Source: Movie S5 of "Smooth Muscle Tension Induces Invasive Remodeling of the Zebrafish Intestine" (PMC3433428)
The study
The authors use the zebrafish mutant meltdown (mlt), which carries a mutation in myh11, the smooth muscle myosin heavy chain gene, to ask how the muscle layer around the gut affects the neighbouring epithelial cells.

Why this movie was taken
It is one of several time-lapse recordings of the actin cytoskeleton in the living gut epithelium; a wild type larva was filmed separately for comparison. This is a live, anaesthetised mlt larva, Tg(miR194:Lifeact-GFP), embedded in agarose. Green is Lifeact-GFP, a peptide that binds F-actin, expressed in the intestinal epithelium; the paper notes that this promoter is also active in the pronephric duct. Single panel, sagittal confocal scans. In this view the gut appears as two apposed epithelial layers, with apical surfaces facing the central lumen and basal surfaces facing outward; the surrounding smooth muscle is not labelled. White arrows were added by the authors. Filming begins at 74 h post-fertilization and lasts 5 h (1 s of movie is 15 min; 100 frames, so about 3 min per frame if evenly spaced). No clock or scale bar is visible in the frames supplied.

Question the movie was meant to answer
How do actin distribution and the shape and position of the epithelial cells change over time, if at all, in the mlt intestine?

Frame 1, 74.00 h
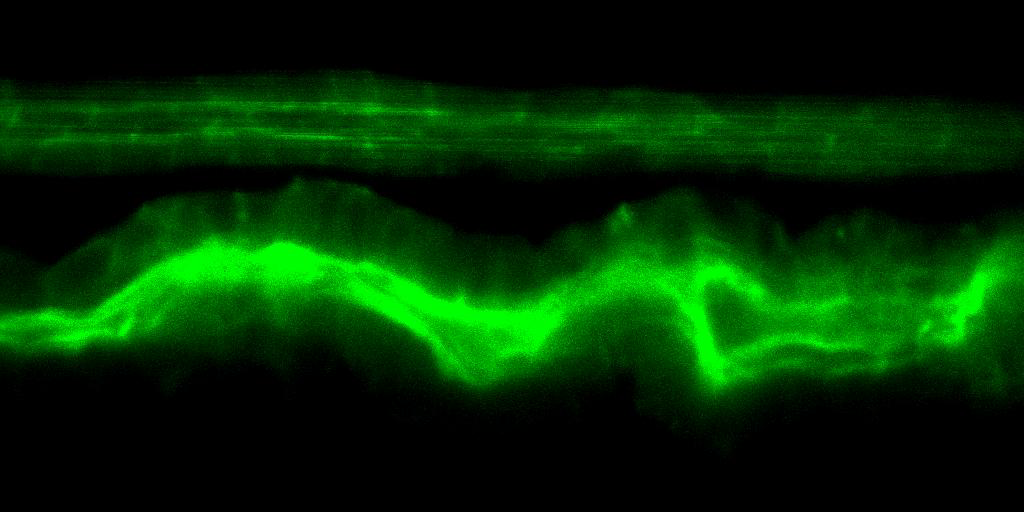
The gut here is a tube of polarized epithelial cells wrapped in unlabelled smooth muscle. Normally each cell concentrates F-actin apically, in the microvillar brush border and the junction-associated belt, and keeps less along its lateral and basal cortex; basally it rests on a basement membrane close to the muscle. Myh11 is the motor that lets this muscle generate tension. Earlier work on mlt described cystic expansion of the posterior intestine and epithelial cells invading the surrounding stroma, so the movie tests whether a defect in muscle myosin changes actin and cell behaviour in its neighbours.

At 74 h the epithelium is still a coherent, polarized sheet. Lifeact is strongest along the apical surfaces, which lie nearly in contact over much of the gut and separate where the lumen is open and angular. The upper layer's cells show faint lateral borders and a dim, scalloped basal edge, with a small actin-rich spot at one crest that could be an early basal accumulation or simply a cell junction. No basal protrusion is clear, though the lower layer's basal edge is too dim to judge. The folded course of the lumen may reflect abnormal muscle tension, but one frame cannot show that. The straight tube alongside, with lengthwise actin filaments, is probably the pronephric duct. The apical signal is near saturation, so modest gains there would be hidden.

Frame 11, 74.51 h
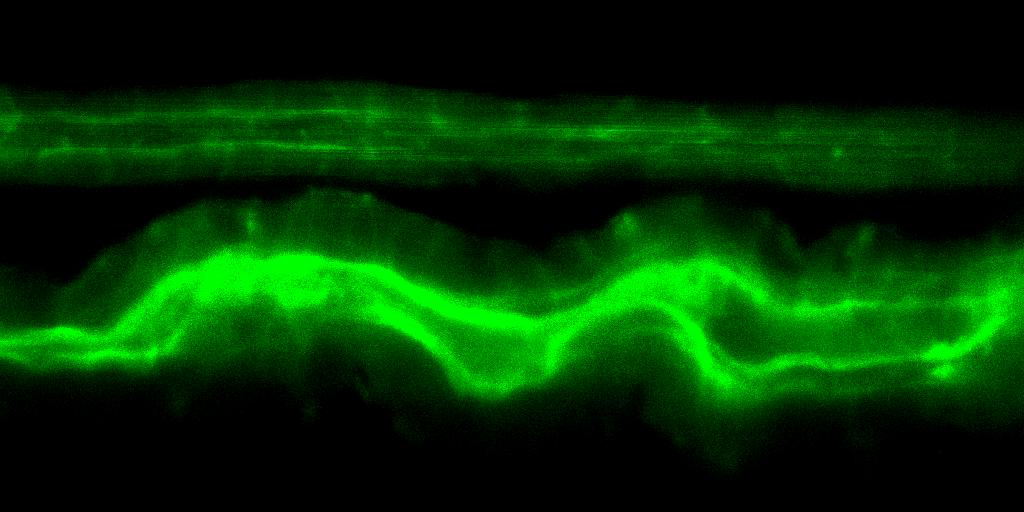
The epithelium stays a coherent, polarized sheet for this half hour, and its clearest change is along the lumen. Apical surfaces that had looked merged now separate into two actin-rich lines, gradually, in the trough between the two folds and along the wider lumen beyond the second fold. Fluid secretion or movement of luminal contents could be parting them. The wild-type larva filmed for comparison also opens and closes its lumen, so this need not come from the mutation. The duct and gut also shift together and different filaments come into view in the duct, so a small focus change may explain much of it. The folds themselves keep their shape, with no sign of a travelling contraction.

Basally, the actin-rich spot at the second crest persists without spreading, making it a stable structure, though still either a junction or a local basal accumulation. A short streak between cells over the first fold becomes more distinct, probably cortical actin at a lateral border. The lower layer's faint basal bulge was already present, and no cell is clearly extending a new protrusion or leaving the sheet.

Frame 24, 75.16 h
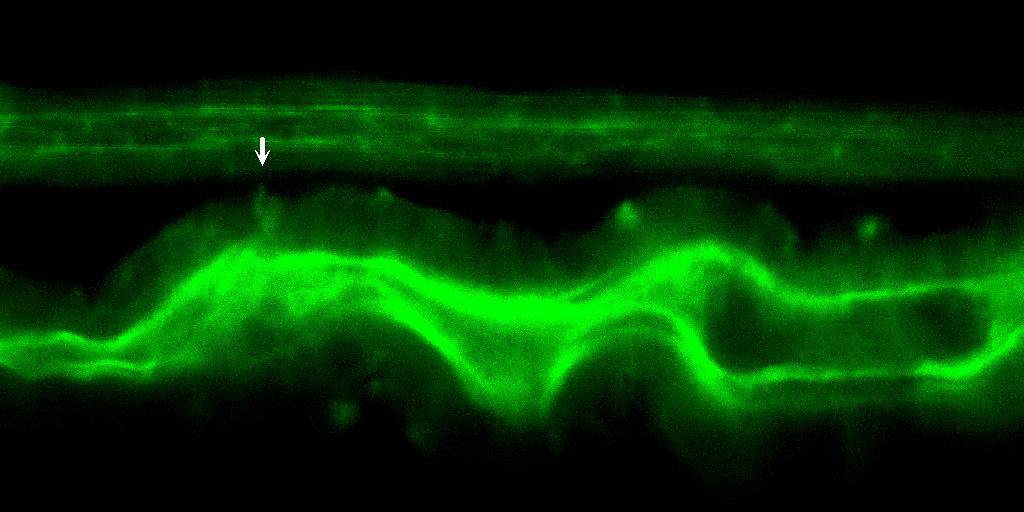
A cell in the upper layer over the first fold is now extending actin toward its basal side. The part of the short streak nearest the apical belt keeps about the same brightness, but from about 75.06 h the structure lengthens into a wavy column reaching the basal edge, where a fine tip now projects slightly, at the authors' arrow. Local actin assembly driving a basal protrusion fits better than a static border, though a shift in focus could add to it. Work on mlt and related myh11 mutants describes such basal protrusions as invadopodia that open gaps in the basement membrane (PMC4892660), but matrix degradation cannot be seen here.

Beyond the second fold, an elongated basal streak condenses into a compact, rounded focus, while the older crest spot persists. A round spot also becomes clearer beneath the lower layer.

The far lumen clears and its walls sharpen, probably from fluid accumulation or refocusing. The surrounding muscle is probably tightening, not slack: the mlt mutation gives Myh11 a constitutive, low-level ATPase activity and a slow tonic contraction (PMC4892660). In keeping with that, the first fold's streak and the second crest's spot now lie about 5% closer together than at the start, and a shallow basal hollow forms at the near foot of the first fold. The sheet remains continuous.

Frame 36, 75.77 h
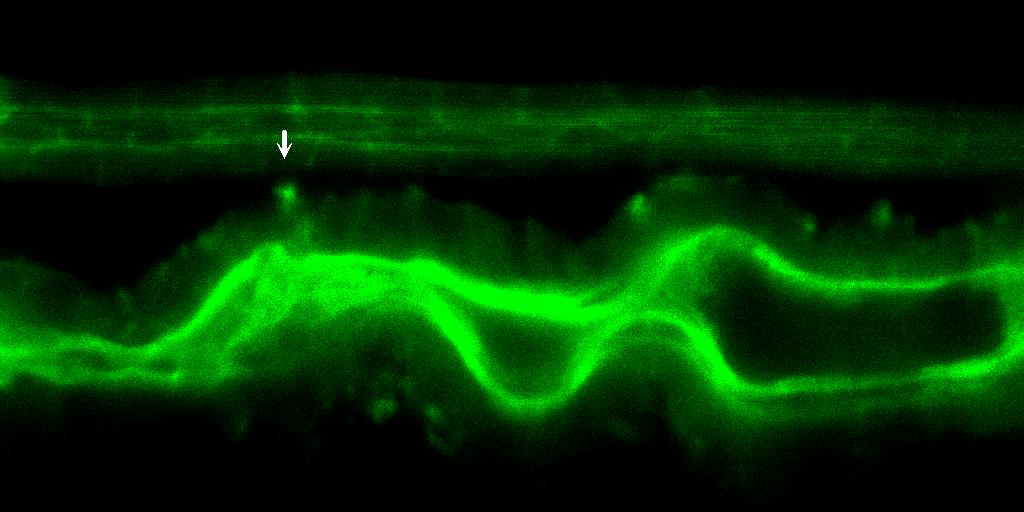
The arrowed cell is now concentrating actin at its basal end, giving the column an actin-rich head. The tip is a distinct bright cap by 75.26 h, nearly triples in signal between 75.16 and 75.41 h and stays strong to 75.77 h as a compact knob standing beyond the neighbouring basal contour. The stem near the apical belt keeps its brightness; only the neck between stem and knob thins, from about 75.57 h. This favours local actin assembly at the tip over transfer of actin out of the stem. It strengthens the invadopodium-like reading, though matrix breakdown remains unseen and the cell body has not left the sheet.

The older crest focus and the one beyond the second fold persist, and another sharpens on the shoulder between them. Beneath the lower layer the single spot gives way to an irregular cluster, so basal actin accumulation is multifocal, although some foci may be drifting into focus.

The first fold slides along the stationary duct toward the second, and the basal hollow at its near foot deepens into a notch, as if the gut were shortening lengthwise under muscle tension. The trough between the folds clears into an open lumen bounded by distinct apical belts, through fluid entry or a changed optical section; the apical actin stays continuous.

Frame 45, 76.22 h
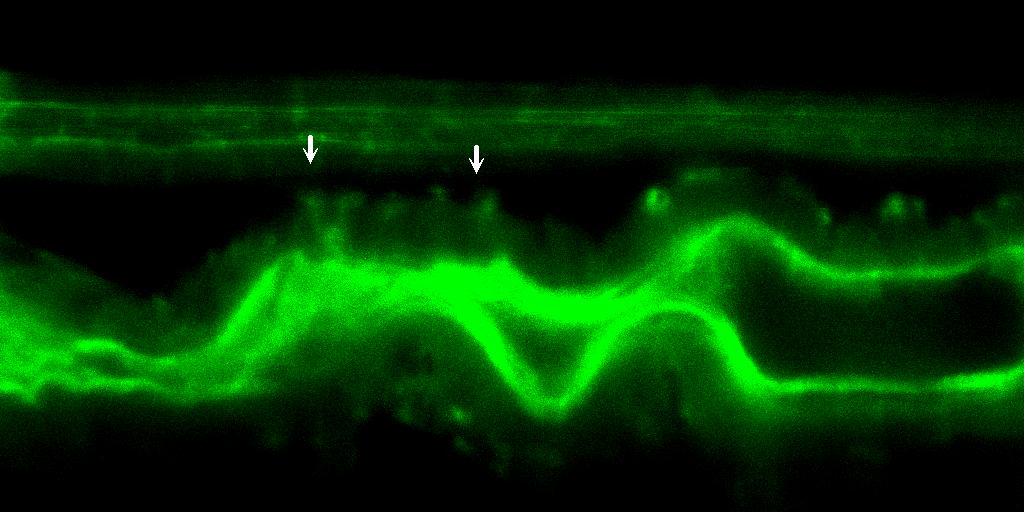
The first arrowed cell remodels its basal actin instead of steadily extending. Its compact knob dims from about 75.82 h, and by 76.07 h two actin-rich arms diverge basally from the shared stem near the apical belt, persisting at 76.22 h. The protrusion may be splitting, or the arms may be the lateral cortices of a wedge-shaped cell, narrow apically and broad basally.

A second cell, under the new arrow on the fold's far shoulder, forms a small basal actin point from about 75.87 h that is clearer by 76.22 h. Nearby apical actin thickens and peaks from 76.12 h, so the two ends may be remodelling together.

The older crest focus enlarges and begins to show a dim centre, resembling a podosome-like rosette or a rounded bleb cortex. The gut keeps gathering: the first fold has moved roughly a tenth closer to the second than at 74 h, the basal notch at its near foot deepens, and the epithelium on the notch's other side begins to swell outward. Tonic muscle contraction shortens the intestine in other work on these mutants (PMC4892660), which fits, though the muscle is unlabelled here. The trough lumen narrows to a V, perhaps through the same tension or a changing section. No cell has visibly left the sheet.

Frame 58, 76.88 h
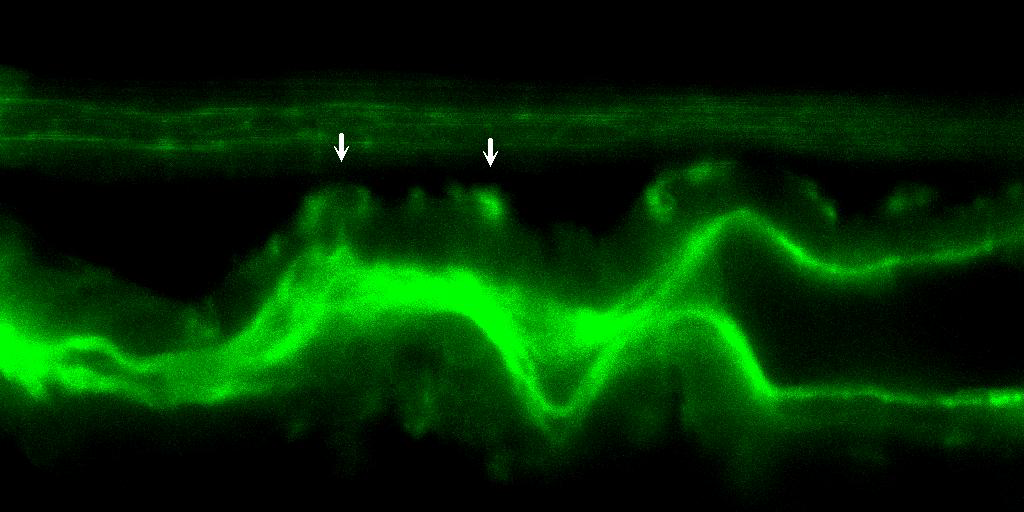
The two arrowed cells now carry their basal actin into broad structures. In the first, the two arms persist until about 76.53 h, then become the sides of a rounded dome, joined by a basal actin cap from 76.68 h. This favours the cortex of a bulging cell, or a small group, over my idea of a splitting protrusion. Apical actin beneath the dome is also changing: low peaks on the belt resolve by 76.88 h into a spike pointing into the dome's base. Cortical contraction, pressure from the folding wall or local loss of matrix restraint could drive the bulge, but none is visible.

The second cell's faint point brightens from 76.53 h and expands abruptly by 76.68 h, reaching a large basal focus by 76.88 h. The apical peak near it has disappeared by about the time this begins, and the adjacent upper apical belt over the trough becomes diffuse. Actin may be shifting from apex to base, although tilting of the folded surface out of the section could also dim the belt.

The older crest structure stays a ring, brighter on its outer side, as nearby basal cortex brightens; a rounded bleb or protrusion cortex remains possible. The notch beside the first fold deepens, so the folded wall continues to gather. Cells still appear attached to the sheet.

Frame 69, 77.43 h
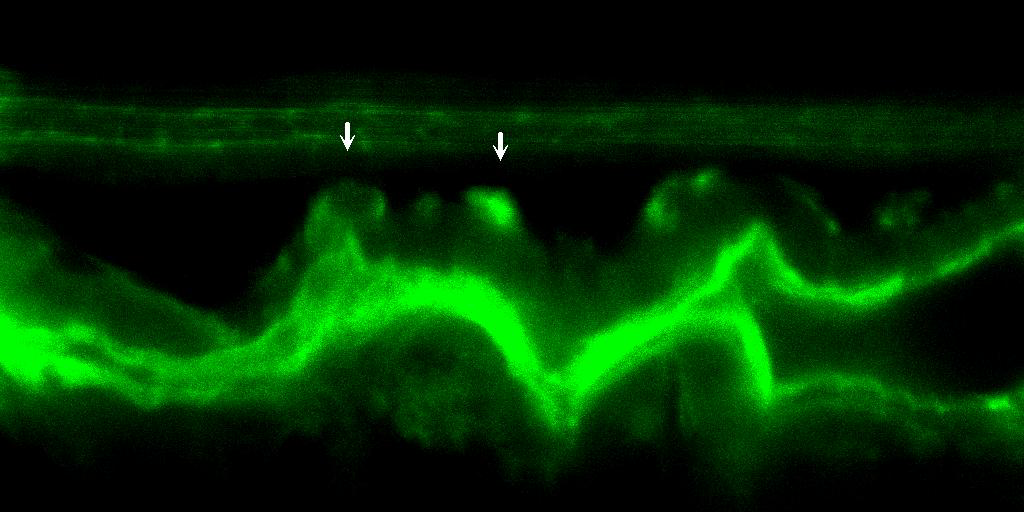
The gut wall is tightening its folds while the arrowed cells keep their basal actin. At the second fold, the rounded upper apical belt gradually sharpens into a peak and the facing lower belt steepens. The lumen just beyond narrows but widens farther along, and the V-shaped trough collapses from about 77.1 h until its belts have nearly merged at 77.43 h. Muscle tension displacing fluid, or apical actomyosin contraction in the epithelium, could do this over half an hour; a changing section could contribute. In another mlt larva with labelled muscle, contracted bands of muscle alternate with swollen epithelium at 76 h, which makes muscle tension the likelier cause here.

The first cell's bulge becomes a rounder dome, and the apical actin spike at its base lengthens steadily, possibly a cell border or a pulled-up apical surface linking dome to belt. Short-lived apical peaks also occur in the wild-type larva filmed for comparison, so it is the lasting growth of this one beneath a dome that stands out. The second cell's focus broadens into a cap, its bright area enlarging by about half, strengthening the case for sustained basal accumulation.

The older crest structure keeps its ring to about 77.18 h before its centre fills in. No cell has detached.

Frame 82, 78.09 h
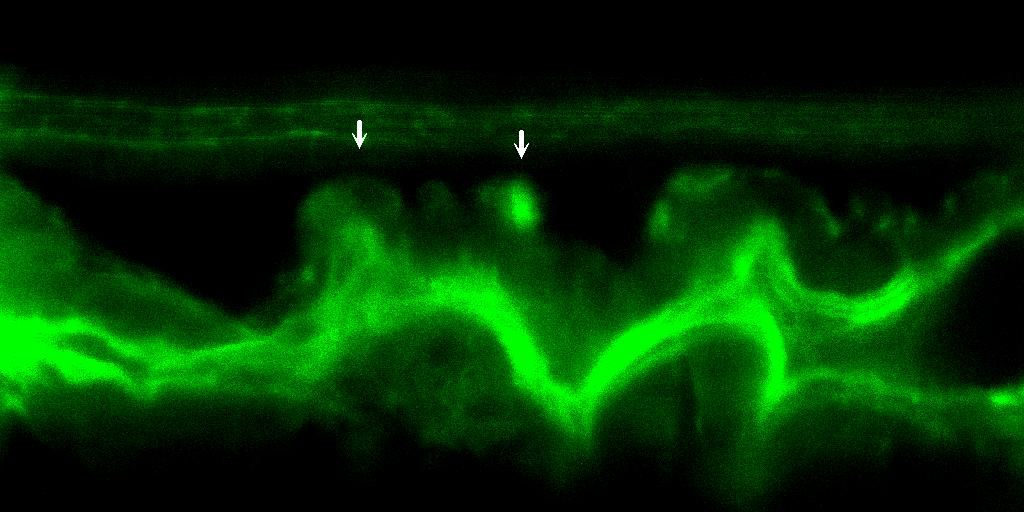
The first arrowed cell, or small cell group, keeps its basal dome while actin organization changes at the dome's base. From about 77.64 h several diffuse streaks fan from the apical belt beside the spike, and the belt loses its sharp edge there; by 78.09 h the spike has a broad, rounded head. That argues against a single cell border. Lateral cortices of converging cells, or apical membrane drawn basally and seen obliquely, fit better. The second cell gathers the brightest part of its cap into a compact focus, distinct by 77.89 h, with a dimmer wing alongside. Its overall bright area hardly changes, so actin is being redistributed within a lasting structure, not visibly gained or lost. At the older crest, separate spots merge into an elongated basal band.

Beyond the second fold, the upper epithelium sags into the lumen as its apical belt thickens and separates into parallel strands, while a basal notch with actin spots sharpens above. The notch beside the first dome is now deep, and the wall on its other side rises outward toward the duct. Continued muscle squeezing or epithelial contraction could buckle the wall this way. Haze filling the narrowing lumen suggests the section also grazes the gut wall, so thickening need not mean new actin. No cell has detached.

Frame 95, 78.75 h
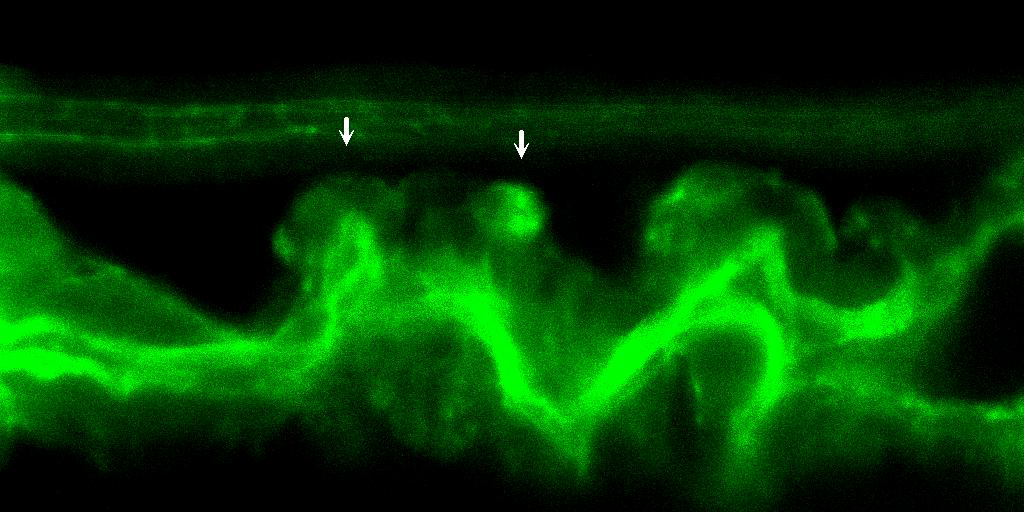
The first arrowed dome now has apical actin drawn into its core. The streaks and rounded spike already resolve by about 78.2–78.3 h into a peaked, two-limbed loop continuous with the apical belt; it strengthens by 78.55 h and persists at 78.75 h. This favours apical membrane pulled basally as the cell group bulges over my alternative of converging lateral cortices. A small actin-rich bud appears on the dome's flank from 78.65 h, suggesting renewed basal protrusion.

Between the two arrowed sites, where small actin points had stood on the basal edge, a third, dim dome swells from about 78.4 h. By 78.55 h it stands at least as far out as the first dome, and by 78.75 h the two abut. It carries little basal actin, so outward bulging does not require a bright basal cap; pressure from the buckling wall, or cells entering the section, could produce it.

The second cell's compact focus spreads into a larger patch, shows internal streaks and fine projections past the cell edge around 78.55–78.65 h, then rounds into an actin-rich cap. Such turnover at a stable site suits an active protrusion better than a fixed adhesion.

Beyond the second fold, the basal foci join a small rounded bulge overhanging the notch, while the apical belt below blurs and the far lumen narrows, through continued buckling or a grazing section. Every bulge still appears connected to the sheet.

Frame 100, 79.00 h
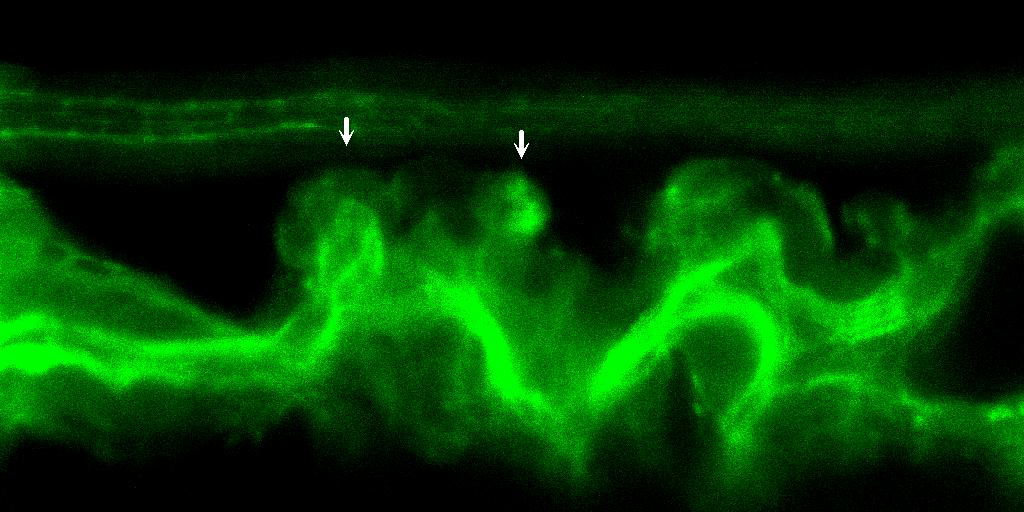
The first arrowed dome keeps its bulge, and the apical actin in its core rounds up. The peaked loop broadens from about 78.90 h and by 79.00 h is an oval ring with a dimmer centre, still joined to the apical belt by a stalk. An apical pocket drawn basally and cut across would look like this, though a separate rounded cell cortex is possible. The flank bud fades over the interval, so it was a transient protrusion or passed out of the section, not lasting outgrowth.

The second cell keeps its actin-rich cap while bright patches shift within it, consistent with continued turnover at a stable site.

At the trough base, the apical belt dims from about 78.90 h, leaving a diffuse gap between its two arms. Local apical actin loss is possible, but the folded surface tilting out of section is likelier, since haze fills the gap. Beyond the second fold, the notch deepens around its overhanging bulge and the belt below looks finely striped, probably a grazing view of apical actin. No cell has visibly detached.

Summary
In the gut, a polarized epithelium concentrates F-actin apically and rests basally near smooth muscle, whose tension depends on Myh11. In mlt the motor is constitutively active and the muscle tonically contracted (PMC4892660). At 74.00 h this mlt epithelium is a folded but coherent sheet, with dominant apical actin and one small basal spot. From about 75 h, a cell over the first fold extends an actin column to its base, and a fine tip projects by 75.16 h. The tip becomes a bright knob by 75.4 h while the stem keeps its actin, then two arms, then the sides of a capped dome from 76.68 h. A second cell forms a basal point by 76.22 h that grows into a large, continually remodelled cap. Other foci appear along the sheet. Meanwhile the first fold slides along the duct toward the second, about a tenth closer by 76 h, and a notch deepens beside it. From about 77 h the folds sharpen and the trough lumen closes, probably through muscle squeezing, epithelial contraction or both. A third dome, poor in basal actin, swells between the arrowed sites from 78.4 h. By 79.00 h the bulges are pronounced but still appear connected to the sheet. The neighbouring duct stays nearly straight, so the folding is local to the gut.

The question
The movie answers this largely for actin and shape. It shows mlt epithelial cells accumulating actin basally, forming protrusions and then rounding outward past the original basal contour. The first site is clearest at 75.16–75.77 h and 76.68–76.88 h, the second at 76.53–77.43 h and 78.09–79.00 h. Apical actin persists over most of the gut, so polarity is redistributed locally, not lost everywhere. Cell position changes by outward bulging and by gathering of the whole wall along its length. The wild-type larva filmed over the same ages keeps a nearly straight gut, a smooth basal edge and no bright basal foci, while its lumen opens and closes and its apical belt briefly peaks; those last changes are therefore not specific to mlt. The difference fits an effect of the mutation, though only one larva of each is compared. Complete exit from the sheet, matrix degradation and stromal invasion are not seen here. Focus changes, unresolved cell borders and near-saturated apical signal limit the reading.

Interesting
1. The first dome's apical spike, present by 76.88 h, becomes a loop by about 78.3 h and an oval ring on a stalk at 79.00 h. It could be apical membrane drawn basally, making a cyst-like pocket, or a rounded cell's cortex; the wild-type gut also contains occasional rounded, actin-outlined cells, but they lack the spike's continuous link to the belt. Confidence is moderate to low. Z-stacks with apical, junction and membrane markers would distinguish them.

2. Basal actin turns over within minutes at lasting sites: the first tip brightens nearly threefold in 15 min, and the second cell's cap redistributes, spreads and shows streaks (77.9–78.75 h). Other work on myh11 mutants found Lifeact-labelled invadopodia at basement membrane gaps (PMC4892660), so these are probably the same structures, though blebbing remains possible for the larger domes. The turnover is fairly secure; degradation here is untested. Tks5 or cortactin, laminin and myosin reporters, with Src or protease inhibition, could test it.

3. The strongest basal structures sit on or beside outward fold crests, and the gut gathers lengthwise as they form, so curvature or local muscle tension may select sites. Confidence is low, given few folds in one plane. Mapping muscle tension and curvature before protrusion, then locally ablating muscle, would test it.

